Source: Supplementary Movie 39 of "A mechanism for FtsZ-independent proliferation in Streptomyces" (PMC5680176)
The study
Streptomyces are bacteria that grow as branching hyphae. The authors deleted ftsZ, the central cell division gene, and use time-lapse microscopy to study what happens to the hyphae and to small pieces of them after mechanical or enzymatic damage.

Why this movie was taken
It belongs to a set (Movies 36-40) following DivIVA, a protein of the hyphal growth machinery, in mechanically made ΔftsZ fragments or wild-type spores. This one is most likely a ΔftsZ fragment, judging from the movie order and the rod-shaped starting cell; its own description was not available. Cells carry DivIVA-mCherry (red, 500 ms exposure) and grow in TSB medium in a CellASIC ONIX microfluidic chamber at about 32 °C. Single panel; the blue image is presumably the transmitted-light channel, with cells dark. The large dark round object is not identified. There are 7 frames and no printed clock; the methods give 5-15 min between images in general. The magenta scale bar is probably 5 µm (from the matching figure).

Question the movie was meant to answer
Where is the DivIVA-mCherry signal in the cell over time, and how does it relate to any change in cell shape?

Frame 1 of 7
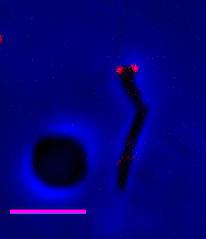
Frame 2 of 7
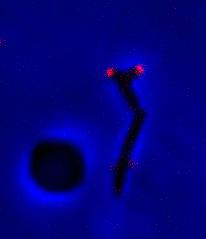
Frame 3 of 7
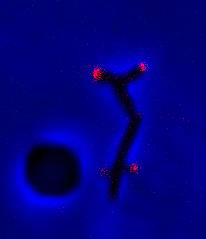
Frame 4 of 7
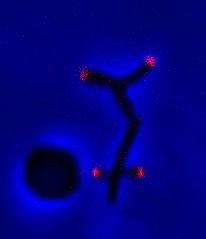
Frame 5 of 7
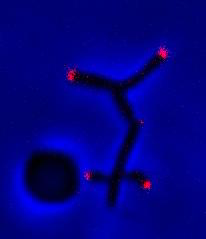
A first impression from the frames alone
A diffuse, oblique DivIVA band across the rod seems to resolve into two opposed branch sites. Seen: in frame 1 the weak DivIVA-mCherry near the far end looks less like two spots than a speckled streak running obliquely from one flank to the other. In frame 2 it is two patches on opposite flanks, and by frame 4 two compact foci cap nearly opposite side branches. Inference: one trans-cell assembly, for example DivIVA at a cross-membrane, damaged septum or wall scar, may have divided and seeded both branches. Known: cross-membranes occur in hyphae lacking FtsZ in S. coelicolor, and DivIVA prefers strongly curved membrane, as at a membrane-wall junction. A boundary here could also explain why the short distal piece stays inert. The frame 1 signal is close to noise, so the band geometry is uncertain.

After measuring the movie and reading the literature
Faint smear precedes two opposite bacterial side branches
In one bacterial fragment, a weak smear of the growth-marker protein DivIVA across the cell comes before two nearly opposite side branches, but one faint, compressed picture cannot show whether it is one structure that splits or two neighbouring spots blurred together.

Streptomyces grows by placing DivIVA at tips and at wall spots that become branches. In this one fragment lacking ftsZ, two side branches form about 2 µm from an inactive end. The first reader suggested that one band of DivIVA crossing the cell split to make both.

The main test came out mixed, so the origin is undecided. I passed model signals through an assumed JPEG compression and fitted them. In frame 2 the method clearly chose two wall foci (2.06 versus 3.67). In frame 1 a band fitted slightly better (best difference +0.22), and 0 of 15 synthetic two-foci images, with or without haze, reached that value. This goes against two simple foci. But a uniform band predicts excess signal at the cell centre (7 of 7 simulations), and the real frame is flat from side to side. Neither model fits well, and the signal lies across the corner of four compression blocks, with the kink of the streak on a block edge.

What is seen: in frame 1, red at the future site is 8.7-10.2 against 1.2-1.4 near the inactive end and 0.38 in background. Fifteen minutes later there are two flank patches, then two capped branches. The branch bases are staggered by about 0.65-0.85 µm, and the smear's ends already have a similar stagger. Extra diffuse red also lies beside the site.

What is untested: whether material moved from centre to flanks, whether the smear crosses the interior or curves round the wall, and any membrane boundary. The movie has no membrane dye and shows no line or notch. The source detected no cross-walls in this mutant and saw it lyse as one compartment, although membrane assemblies persist in the S. coelicolor mutant.

None of 5 other DivIVA movies showed a clear band before opposed branches, by eye and with incomplete coverage. The one comparable event, in Movie 37, had a flank focus and no visible band.

The source already reports DivIVA at nascent branch sites and prints this fragment with the smear unmarked. Supplementary Fig. 7b shows multi-site regrowth without DivIVA. The nearest earlier work traced 42 of 52 branches to splitting of tip foci and did not see splitting of foci that had not branched. My judgement, inferred: 55% two wall clusters with added diffuse signal, 35% one assembly that resolves into two, 5% an internal boundary, 5% artefact. Uncompressed z-stacks at one-minute intervals would decide.

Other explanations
1. One continuous DivIVA patch or band, across the cell or round its wall surface, resolving into two sites: about 35%. For: A-B test; centre falls from 1694 to 962 by frame 2. Against: no centre excess; one frame; block-edge kink; unknown codec. A projected image cannot tell a trans-cell structure from an arc of wall patch.
2. DivIVA at a cross-membrane, septum or scar that isolates the inert end: about 5% (a special case of rival 1, counted separately). For: membrane assemblies persist in S. coelicolor ΔftsZ and 27% of DivIVA foci coincide with membrane assemblies. Against: source detected no cross-walls in this mutant and saw lysis spread as in one compartment; no line or notch in transmitted light. No membrane dye or bleaching exists here, so it cannot be tested.
3. Compression or noise only: about 5%. Against: signal over 20 times background at the place where both branches form.

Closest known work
Nearest: PMC3297577 (passages opened). S. coelicolor DivIVA-EGFP foci precede branches; 42 of 52 nascent branches (81%) came from tip-focus splitting; foci that have not made a branch 'do not undergo splitting'. Same: lateral DivIVA before outgrowth. Differs: intact growing hyphae; splitting of a tip focus. Left as possibly new: a diffuse lateral signal resolving into two opposed sites in a fragment, n=1 and not established.
PMC5680176 (source, opened): same fragment, DivIVA at nascent branch sites; no band.
PMC4909990 (passages opened): membrane assemblies in S. coelicolor ΔftsZ and 27% co-localisation with DivIVA foci; no time-lapse of DivIVA at branches.
PMC4990651, PMC8348161: abstract openings in search results only, not opened.

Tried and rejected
Single blob: worse in frame 1 (3.21 versus 1.93-2.43). Pure noise: rejected. Two foci plus haze as a full account: tried and failed to reproduce the real A-B in 8 of 8. Uniform band as a full account: centre excess in 7 of 7 not seen in the real frame. Oblique geometry as reliable: rejected, block-edge kink. Printed figure as a cleaner source: no better. JPEG codec, quality and speckle noise are assumptions.

